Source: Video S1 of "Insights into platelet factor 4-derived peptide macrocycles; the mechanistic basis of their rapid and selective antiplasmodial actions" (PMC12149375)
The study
The authors examine how platelet factor 4 and its derived peptides (PDIPs) act on live Plasmodium falciparum inside human red blood cells, using flow cytometry, mass spectrometry, growth assays and live microscopy.

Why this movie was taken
It is the no-peptide control for time-lapse imaging of peptide-treated cells. A magnet-enriched, trophozoite-stage parasite expressing GFP-tagged plasmepsin II (PMII-GFP, green), a soluble protein of the parasite's digestive vacuole, sits inside a red blood cell. Greyscale is differential interference contrast, showing the parasite and host cell; the hemozoin crystal lies in the digestive vacuole. Single merged panel, inverted microscope, 630x. One frame about every 3 s; printed clock (min:s) runs from 00:00 to 09:28. Scale bar 2 µm.

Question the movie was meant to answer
Under these imaging conditions without peptide, where is the GFP signal and how bright is it over time, and do the parasite and host cell change in appearance?

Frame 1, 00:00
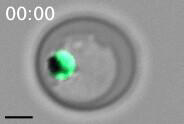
A living trophozoite is digesting its host red blood cell from within, and its digestive vacuole is intact at the start of the recording. The parasite takes up host haemoglobin by endocytosis and delivers it to this acidic compartment, where plasmepsin II and other proteases break it down into peptides and amino acids. The toxic haem left behind is crystallised into hemozoin, whose paramagnetism allowed the magnetic enrichment.

Because PMII-GFP is soluble in the vacuole lumen, it reports whether the vacuole membrane holds: a leak should spread the signal into the parasite cytoplasm and dim the vacuole. GFP is also quenched by acid, so brightness could reflect pH or bleaching as well as protein amount. Earlier work indicates that platelet factor 4 and related peptides kill parasites by lysing this vacuole; this peptide-free control tests whether imaging alone disturbs it.

Here PMII-GFP fills a sharply bounded compartment about 2 µm across, with no obvious signal in the surrounding parasite. The dark mass on one side is hemozoin, which excludes or masks the GFP. The parasite occupies much of the host cell as a paler body, while the darker rim of host cytosol probably still holds haemoglobin inside a smooth, round, unbroken red cell membrane.

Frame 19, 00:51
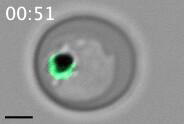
The hemozoin crystals are tumbling inside the digestive vacuole, so the lumen around them must be fluid enough to let them turn. The crystal mass begins on the side facing the nearby red cell membrane, swings round within seconds, stretches briefly into a band across the vacuole, and by 00:51 is a compact block near the opposite edge. Soluble PMII-GFP fills whatever space the crystals leave, so its large cap becomes a crescent on the other side. The smaller bright area therefore probably reflects masking by the crystals rather than enzyme loss, although some bleaching or a pH change cannot be excluded.

The vacuole keeps its size and no GFP appears in the parasite cytoplasm, so its membrane is holding. In other work, hemozoin motion stops when parasites die. Its drive is debated: thermal agitation alone, or propulsion from peroxide breakdown at the crystal surface. The parasite's edge shifts only slightly, and the host cell stays round.

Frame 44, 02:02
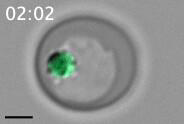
The digestive vacuole keeps its contents mobile and contained. The hemozoin mass drifts along the side facing the parasite body, lies near the vacuole centre by 01:39, then moves within about ten seconds toward the side nearest the red cell membrane. By 02:02 it looks less compact, with its darkest part at that edge, so the crystals have probably turned or spread rather than dissolved.

PMII-GFP reappears on the side the crystals leave, which supports displacement and masking rather than enzyme loss as the cause of the earlier crescent. Intermediate signal over much of the dark material suggests that GFP-filled fluid lies above or below the crystals, though motion between the two channels' exposures could also create overlap. This shifting cover makes small pH or bleaching effects hard to judge.

The vacuole keeps its size, no GFP is evident in the parasite cytoplasm, and the parasite's indented outline and round host cell persist: about two minutes of imaging have caused no visible lysis.

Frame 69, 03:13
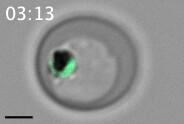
The hemozoin keeps moving inside an intact digestive vacuole, but unevenly. The crystals gather from their spread state into a dense block within about ten seconds, then form an oblique slab facing the red cell membrane. From 02:39 to 03:01 the slab mostly rocks in place. By 03:13 it has swung into a compact wedge nearer the vacuole centre. Regrouping this fast fits turning or re-stacking of existing crystals, since crystal growth should be far slower; it supports the earlier view that they had not dissolved. The pauses may come from crystals jamming against each other or the vacuole wall.

PMII-GFP again fills the space they vacate, including a thin rim on the side facing the red cell membrane, and remains bright where unmasked, so there is no clear sign of enzyme loss or strong bleaching. None appears in the parasite cytoplasm. The parasite's indentation softens and shifts slightly, probably reflecting modest shape change in a pliable cell, while its host stays round and intact.

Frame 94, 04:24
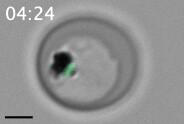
The digestive vacuole still holds its contents, but its unmasked PMII-GFP is now weaker as well as smaller in area. From 03:24 to 03:47 the hemozoin forms a rounder mass with dim, mottled GFP over it, probably because the crystals have turned or spread so that fluorescent fluid lies above or below them. The overlap recurs over about 20 seconds, making a single mismatch between exposures less likely, though continuous motion could still blur the two channels. By 04:01 the crystals pack into a dense block toward the parasite body, then shift toward the red cell membrane by 04:24, leaving a narrow GFP pocket on the opposite side.

Masking explains the smaller area, but the pocket looks duller than at 03:13, so modest bleaching, acid quenching or a thinner fluid layer are now more plausible. Leakage is not supported: no GFP is evident in the cytoplasm, and the vacuole keeps its approximate size. The parasite's indentation persists and its host remains intact.

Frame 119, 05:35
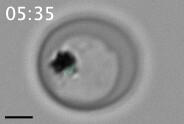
The hemozoin is still turning inside a vacuole that retains its PMII-GFP, but the visible signal is now clearly weaker. By 04:35 the crystals spread into lobes over the narrow pocket seen at 04:24, and the signal almost disappears. By 04:58 they have regrouped, and PMII-GFP is visible again beside them; it then fades unevenly, with a brief partial recovery at 05:26. A leak would not refill the vacuole within seconds, so the returns point to masking, perhaps with small focus shifts.

Masking does not explain everything. At 04:46 a gap between crystals shows only faint signal, and at 05:35 the exposed pocket is only about a quarter as bright as at 04:24. Cumulative bleaching is therefore probably adding to the loss, though acid quenching or a thinner fluid layer could look the same.

No PMII-GFP is evident in the cytoplasm, although a small, diluted leak would now be harder to detect. The parasite's indentation relaxes into a gentle shoulder, and its host stays round with its dark cytosol retained, so neither cell shows lysis.

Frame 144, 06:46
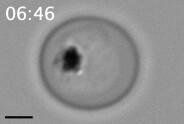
The host red cell has begun to lose its haemoglobin, the first major failure in this control. From about 06:15 its edge becomes slightly rounder and its cytosol slightly paler without the cell growing wider, as if it takes up water and approaches a sphere. Then, within the three seconds after 06:43, the cytosol loses about a third of its remaining optical contrast and the parasite's boundary nearly vanishes. A membrane leak would release haemoglobin and erase this difference while leaving the membrane outline, as seen here. A focus change alone fits less well because crystals and host edge remain distinct. Modelling suggests that infected cells come close to lytic rupture because the parasite makes their membrane leaky to salts [PMC2659444], so little extra damage may be needed; light-driven oxidation is a possible trigger, and spontaneous lysis is another.

The hemozoin still shifts as one confined cluster with small side pieces, so the vacuole has not visibly dispersed. PMII-GFP fades below detection by about 05:50, well before the host leaks, and afterwards shows only brief faint traces beside the crystals, the clearest at 06:34. No flush into the parasite cytoplasm accompanies the fading. Because acid dims GFP, release into the near-neutral cytoplasm would be expected to brighten it, so bleaching and masking fit better; a leak of protein already bleached cannot be excluded.

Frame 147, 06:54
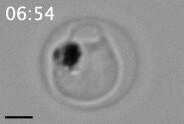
The host red cell has now almost emptied into a ghost, confirming the haemoglobin leak inferred at 06:46. Haemoglobin-rich cytosol had made the host optically denser than the parasite. As it leaked out, the two briefly matched around 06:46, hiding the parasite's edge. By 06:48 that edge returns with a bright surrounding fringe, and by 06:54 it is sharp while the host outline fades, so the parasite is now probably the denser body. Most of the loss takes only about ten seconds. The ghost stays round and about the same size, which suggests leakage through holes rather than collapse. The rounding and slight paling before the leak would fit colloid-osmotic lysis, perhaps triggered by photodamage.

The parasite keeps a continuous, pear-shaped outline, so it has not visibly lysed with its host. A rounded compartment at its narrow end reaches toward the host membrane, partly in a space that had looked like plain host cytosol. Its pale interior argues against trapped haemoglobin-rich cytosol, so it is perhaps a parasite lobe or an extension of the parasitophorous vacuole membrane, which is known to send membranous outgrowths into the host [PMC4058088].

The hemozoin still shifts as a confined cluster. PMII-GFP is not detectable beside it, so vacuole integrity remains unresolved.

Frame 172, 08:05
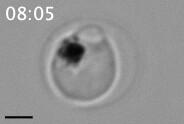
The host red cell finishes emptying while the parasite inside it holds together. The ghost's outline fades mainly by 07:17 and changes little afterward, as expected if the last haemoglobin drains down a shrinking gradient. Its diameter stays about the same, so the membrane has probably not broken up.

The parasite loses its pear-like shoulder and becomes a smoother oval with a sharp, continuous edge. Loss of the surrounding dense cytosol, new ionic conditions or membrane tension could drive this rounding, but there is no swelling. The compartment at its narrow end shortens slightly and, already paler than the parasite body, brightens a little further, so its contents probably differ from parasite cytoplasm; its identity remains unsettled.

Hemozoin still separates into side pieces and regroups from one three-second frame to the next within the same small region, about as restlessly as before the host lysed. The vacuole is therefore still fluid and probably bounded, although crystal confinement cannot exclude a leak of soluble protein. With no PMII-GFP detectable in vacuole or cytoplasm, bleaching and diluted release remain hard to distinguish.

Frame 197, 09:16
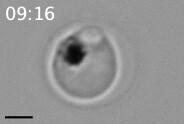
The parasite and its emptied host have reached a near-steady state, with hemozoin motion the main activity still visible. The crystals remain within one small region but keep changing arrangement: a projection toward the parasite body appears by 08:28, folds back into a compact mass by 08:34 and forms again within seconds. By 09:16 the main mass is compact, with a few small pieces separated from it on the side facing the host membrane. The lumen therefore probably remains fluid and bounded, although thermal agitation could move crystals without active metabolism, so motion does not prove the parasite is alive.

This regrouping exposes space around the crystals, yet no PMII-GFP reappears as it did earlier. Masking alone now explains the loss poorly; bleaching, quenching and diluted leakage remain possible.

The parasite keeps a sharp, continuous edge and becomes slightly shorter and rounder, its outline shrinking by about five percent, perhaps from modest water loss or continued relaxation. The compartment at its narrow end persists. The ghost's faint outline stays about as visible as at 08:05, so little haemoglobin is probably left to lose, and it has not visibly fragmented.

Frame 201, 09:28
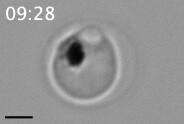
The digestive vacuole still lets its hemozoin move as the recording ends, even though its host is an emptied ghost. A small crystal piece stands apart on the side facing the parasite body at 09:19 and is no longer separate at 09:22. Fainter pieces then shift on the side facing the red cell membrane, and the main mass is a compact oval by 09:28. Such quick turning without dispersal fits a fluid, still-bounded lumen, but shows neither that the parasite is metabolically active nor that its vacuole is leak-tight.

No PMII-GFP reappears. Because the signal was confined while visible and weakened before the host lost its haemoglobin, cumulative bleaching is probably the main cause; late leakage or quenching remains possible. The parasite's edge, its narrow-end compartment and the faint ghost outline barely change. Without peptide, then, this host lysed during imaging while its parasite stayed visibly whole, so host lysis or GFP loss alone would not be a specific sign of peptide action.

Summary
The trophozoite digests host haemoglobin in an acidic vacuole, where PMII-GFP marks the soluble lumen and the released haem is stored as hemozoin. At 00:00, PMII-GFP fills a sharply bounded vacuole and the parasite lies in haemoglobin-rich host cytosol. Through 03:13, hemozoin crystals tumble and regroup within seconds, and PMII-GFP fills the space they vacate, so the lumen is fluid and the membrane appears to be holding. From 04:24 the exposed signal weakens, by 05:35 it is faint even where unmasked, and by about 05:50 it is gone apart from brief traces, the last at 06:34.

The host becomes slightly rounder and paler from about 06:15 without widening, then loses most of its haemoglobin between 06:43 and 06:54, leaving a round ghost. The parasite keeps a continuous edge, and its outline smooths into an oval by 08:05. Hemozoin still moves, confined to one region, until 09:28. The host has therefore lysed without visible parasite lysis, but neither parasite viability nor late vacuole integrity is established.

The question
The movie answers this partly. PMII-GFP location is clear early: it stays in the digestive vacuole, with none evident in the parasite cytoplasm while the signal is readable (00:00, 03:13). Its brightness falls beyond what crystal masking explains (04:24, 05:35), and it is lost about a minute before the host lyses. Bleaching is the likeliest cause. In a companion cell from the same study, probably peptide-treated, the signal instead floods the whole parasite within seconds and grows brighter overall; nothing like that happens here. Acid quenching, or late leakage of protein already bleached, cannot be excluded. Appearance does change: the host becomes a ghost (06:43 to 06:54), while the parasite rounds but stays whole. One cell cannot show how typical this is, and its no-peptide identity is itself inferred from file order.

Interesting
First, the host loses its optical density within about ten seconds while the parasite stays bounded. This suggests host-selective permeabilisation, perhaps photo-oxidative or osmotic. I am fairly confident of haemoglobin loss, but not of its cause. The companion cell's host also empties within seconds, about two minutes before its vacuole signal escapes, so the two lyses are separate events and host lysis alone does not report peptide action. Varying light dose, adding antioxidants or osmotic protectants, and imaging unexposed neighbours would test the cause.

Second, hemozoin keeps turning for more than two and a half minutes after host lysis, about as restlessly as before it. In the companion cell the crystals become nearly still within about two minutes of the signal escaping the vacuole. This supports a fluid, bounded vacuole here, but active propulsion is uncertain. Tracking crystals before and after lysis, in killed parasites and with altered peroxide levels, alongside a photostable lumen marker and a pH sensor, would separate motion, leakage and quenching.

Third, a pale, rounded compartment becomes apparent at the parasite's narrow end after lysis and persists to 09:28. It could be an extension of the parasitophorous vacuole membrane, a swollen vacuolar space or a parasite bleb; its paleness makes trapped haemoglobin-rich cytosol less likely, but I am unsure. A similar round body appears beside the parasite in the companion ghost. Labelling the parasite plasma membrane, parasitophorous vacuole membrane and host cytosol in three dimensions would identify it.

